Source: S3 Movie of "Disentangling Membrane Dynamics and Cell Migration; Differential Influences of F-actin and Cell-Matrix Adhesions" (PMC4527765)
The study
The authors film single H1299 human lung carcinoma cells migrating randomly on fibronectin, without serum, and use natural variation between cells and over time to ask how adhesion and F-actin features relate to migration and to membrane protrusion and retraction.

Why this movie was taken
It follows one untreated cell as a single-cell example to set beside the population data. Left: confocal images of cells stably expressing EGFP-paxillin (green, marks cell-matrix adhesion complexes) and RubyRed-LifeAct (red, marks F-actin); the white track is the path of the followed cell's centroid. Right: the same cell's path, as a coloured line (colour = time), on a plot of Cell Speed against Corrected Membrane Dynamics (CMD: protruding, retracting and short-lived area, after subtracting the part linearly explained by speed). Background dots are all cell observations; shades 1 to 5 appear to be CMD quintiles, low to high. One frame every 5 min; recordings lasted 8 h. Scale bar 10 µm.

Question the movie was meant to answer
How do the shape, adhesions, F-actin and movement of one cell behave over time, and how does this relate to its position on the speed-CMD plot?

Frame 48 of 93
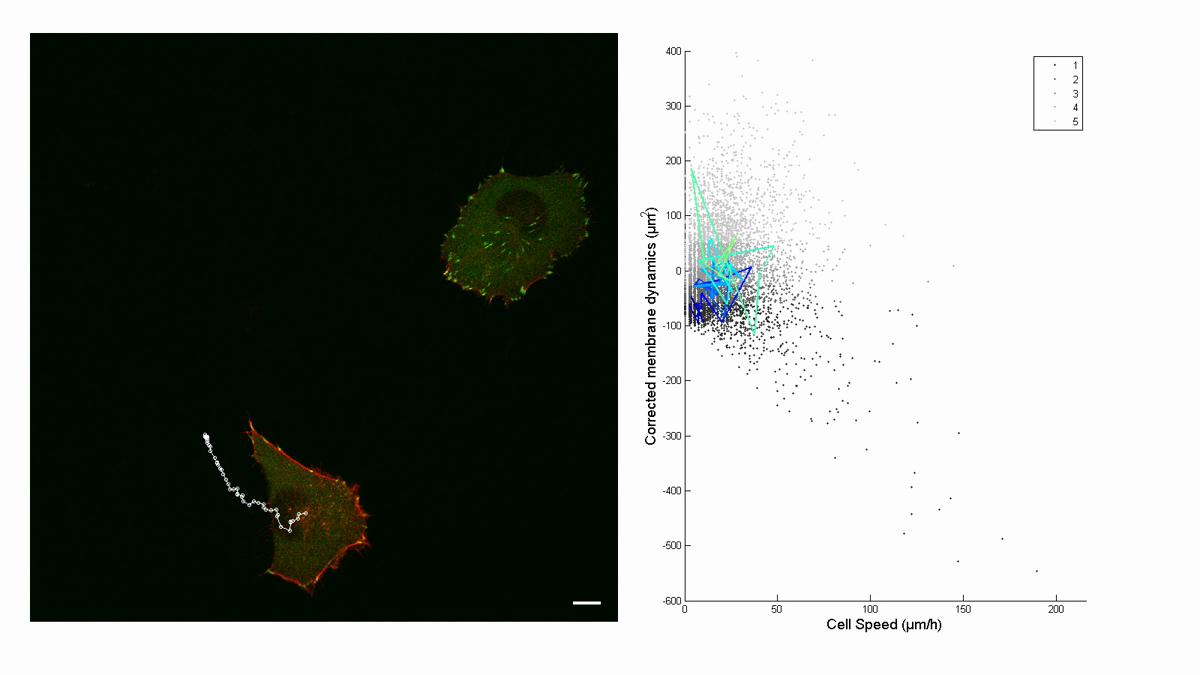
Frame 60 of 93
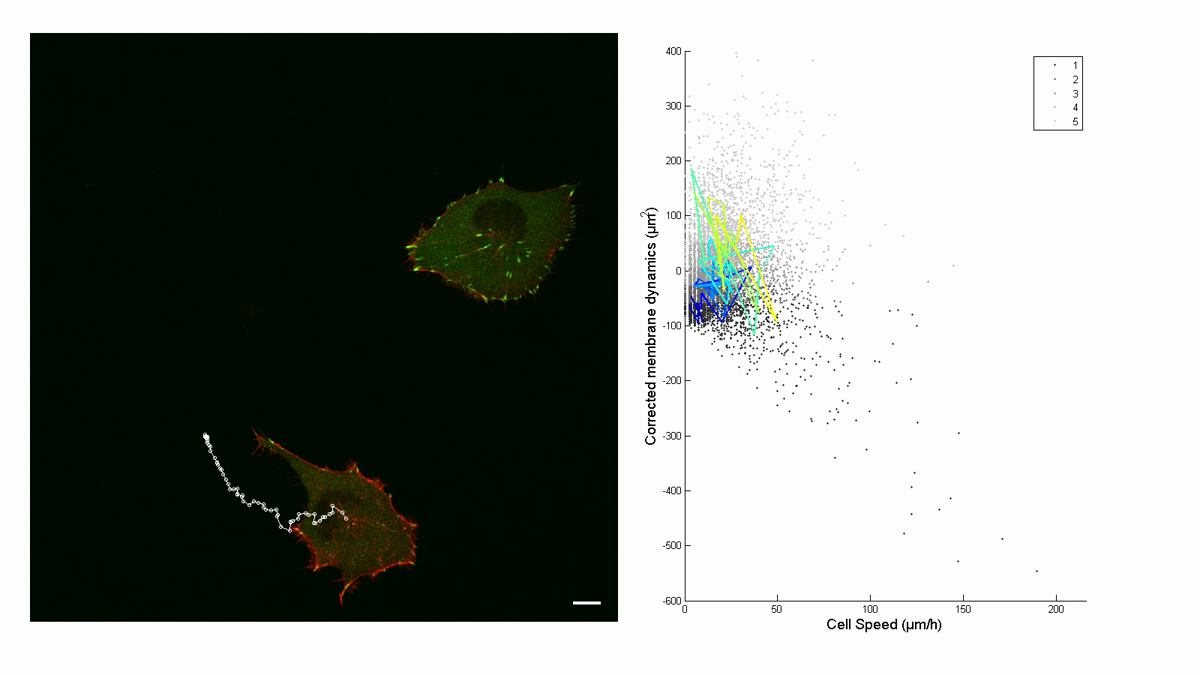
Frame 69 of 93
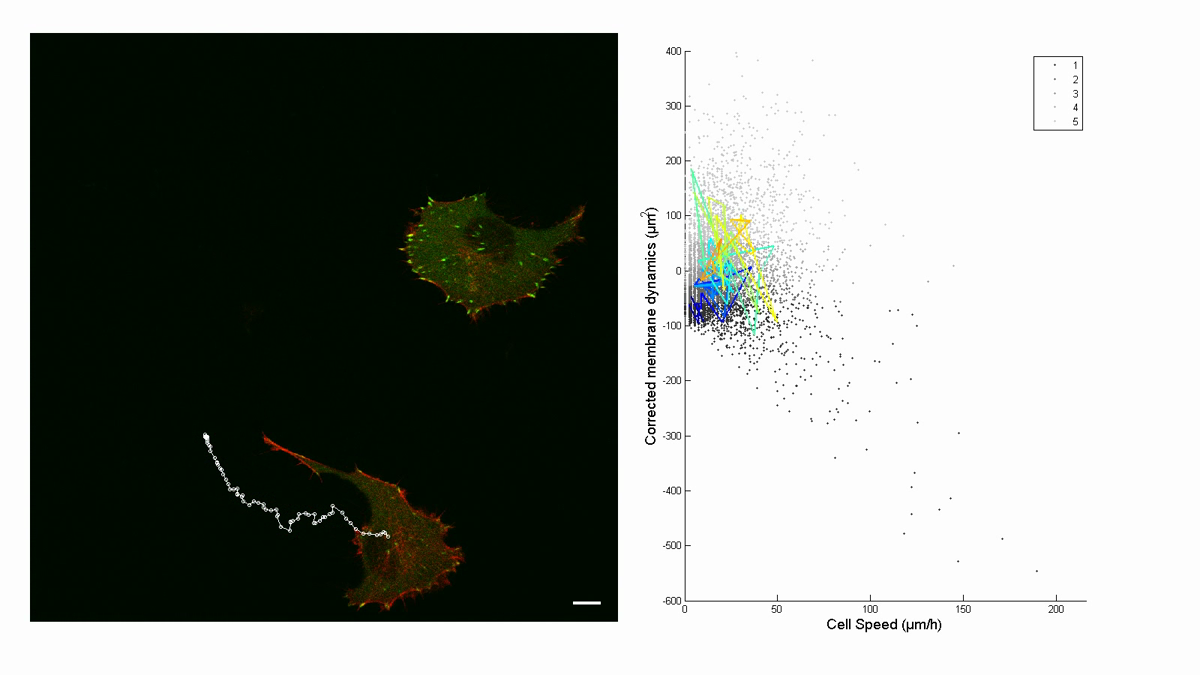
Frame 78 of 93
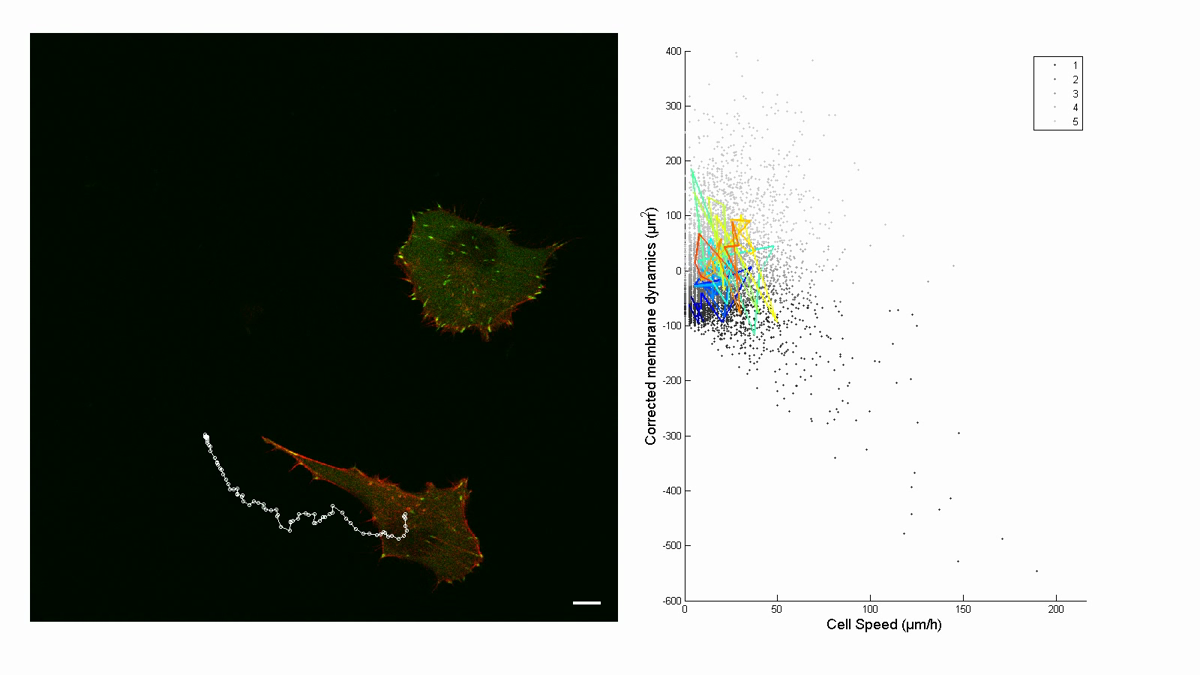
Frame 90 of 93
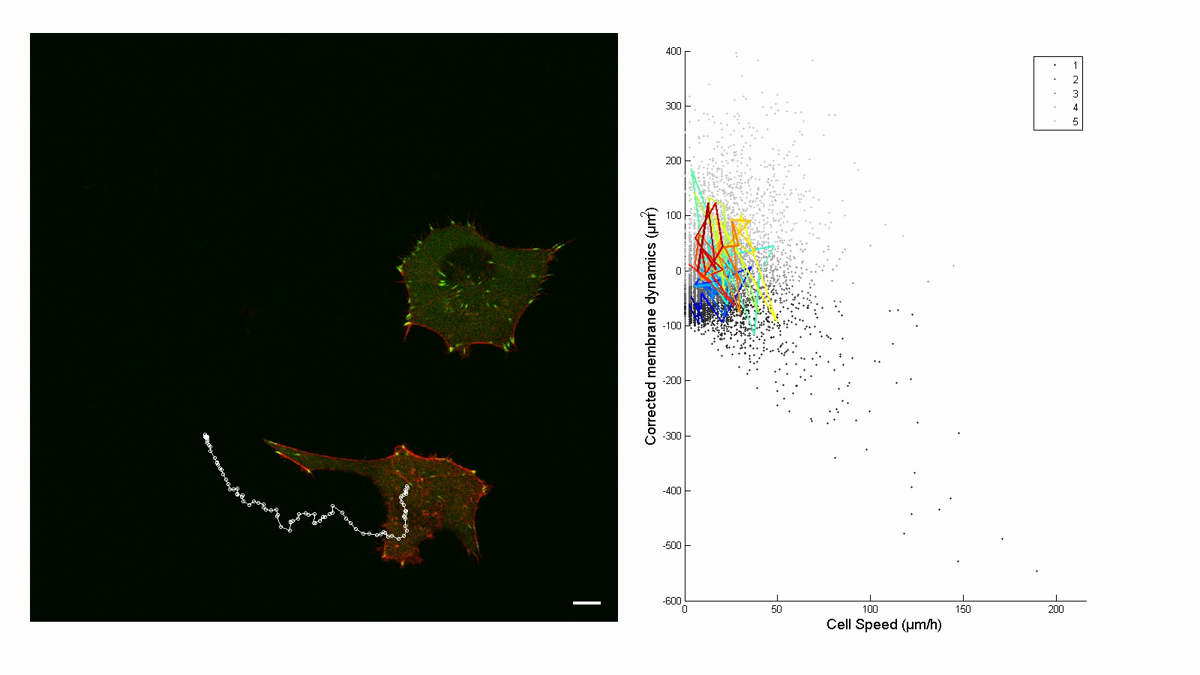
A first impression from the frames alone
Anchored tail repeatedly empties to a strand and refills instead of completing release. Seen: the tail thins to a LifeAct-marked strand (about frames 50, 61-66, 71) and each time broadens again (53-58, partly 69, 74-79), while its tip stays within several µm from frame 60 onward. Established: a migrating cell is normally expected to detach or snap its tail, and a retraction fibre is usually treated as a passive remnant. Inference: a persistent paxillin-bearing anchor and an actin strand could act as a reusable track or positional memory, letting cytoplasm return and storing the option to reverse or turn. The refill at 71-78 overlaps the sharpest turn of the track, although withdrawal of a flank contributes more to the centroid shift.

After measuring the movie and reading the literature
Thinned cell tail refills along its old strand
In one migrating lung cancer cell, a trailing tail three times thinned to a strand and three times refilled instead of letting go, while its far-end adhesions were replaced; what drives this, and whether it steers the cell, was not tested.

The decisive tests were not possible here: no frames faster than 5 min, no membrane, volume or Rac/Rho marker, no cutting, and no control for how precisely other edges regrow. What follows is what one cell's tail did, not why.

A crawling cell must let go at the back. This one drained its tail to a thin actin strand and refilled it in 3 of 3 clear thinnings: thin at frames 51-52, 65-66 and 71-72, refilled at 53-54, 68 and 73-76. Tail area in a fixed box was 68, 127, 64 and 176 µm² at frames 65, 68, 71 and 76; thickness at one column was 1.5, 6.7, 1.9 and 7.0 µm. Cytosolic signal followed. Event 1 rests more on the images, because the windows include cell body.

In events 2 and 3 the strand was unsevered at this resolution and most of the upper edge returned to within 0.4 µm; the body end moved 2-3 µm as it widened, and event 1 shifted up to 2.6 µm. LifeAct-rich ruffles and spikes during refilling, including one part-way along the strand, favour active protrusion, but passive backflow is not excluded.

The anchor is not one lasting adhesion. A patch slid towards the body, new patches appeared further out as the tip re-extended about 8 µm, and one near x=290 brightened and stayed. The order fits renewal of grip; cause is not shown.

The memory idea is undecided. The centroid moved upward around all three refills, but refilling itself moves a centroid. In the last turn, lower-flank loss contributed 4.9 µm, other growth 3.5 and the tail 2.5.

In the other movies three more tails refilled once or partly: one in S1 broadened behind a ruffle, two in S2 regrew actin and then released. So, among four tails chosen by eye, all refilled, one repeatedly, and two released afterwards. Refilling does not guarantee retention.

The passages read do not report it, and the paper's figure of this cell shows three isolated frames. The nearest opened paper describes daughter cells respreading along retraction fibres after mitosis; lamellipodial cycling over filopodia is known to mature their adhesions, and cells re-follow footprints. What is left as new is repeated refilling of one interphase tail, in one cell: a new setting for known behaviour. Imaging at 10-20 s with membrane, volume and Rac markers, and cutting the thin strand, would test it.

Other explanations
1. Passive cytoplasmic backflow into an elastic tail, pushed by body contraction. About 0.18, or a contributor. For: cytosolic green returns and the lower flank withdraws. Against: LifeAct-rich knot part-way along the strand and new distal adhesions. Not excluded at 5-min sampling.
2. A new protrusion on adhesive ground left behind, with the strand not acting as guide. About 0.09; open for f41-43, where only faint fibres remain, and for event 1. Against for events 2 and 3: strand signal stays far above background and most edge columns keep position. Cutting would be needed to decide.
3. Focus or segmentation artefact. About 0.03. Against: strand, paxillin patches and body edge stay sharp in the same frames.
4. Adhesion strength or tension decides release versus refilling. Compatible with the best explanation; not measured. 2 of 4 tails released after refilling.

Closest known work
Nearest opened: PMC7614879: retraction fibres give mitotic cells a memory of interphase shape and daughters respread along them. Same: spreading along surviving fibres. Left as new: an interphase migrating cell, its tail, and three cycles on one tail, in one cell.
PMC4167701 (opened): filopodial shaft adhesions grow when overrun by a lamellipodium and mature only with local protrusion-retraction cycles. Same: cycling over a thin actin projection with adhesion growth. Differs: front of spreading fibroblasts.
PMC7380942 (opened): Rac/Rho waves reach the rear before tail retraction; with ROCK inhibited, an oscillatory centre forms in the tail and cells fail to retract it. Differs: no strand refilling in the passages read.
PMC8257581 (opened): cells are guided by their own long-lived footprints. Differs: deposited footprint, no strand in the passages read.
PMC10881163 (not opened, abstract opening only): fibroblast narrow tails retract irregularly and abruptly.
A remembered lead on curvature-driven re-protrusion after retraction was not found and is untested.

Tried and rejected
First strand script used a background box crossed by the white track; its gap and thickness output was discarded and redone.
Single persistent anchor: rejected, patches slide and turn over.
Refilled tail as the main cause of the last turn: not supported (approximate, since the track was erased and the segmentation closed).
My earlier wording that previous refills were not followed by a change of direction was too strong: upward steps accompany them too.
Severed strand: rejected at image resolution for events 2 and 3 only.
f62-63 as a full cycle: not counted.

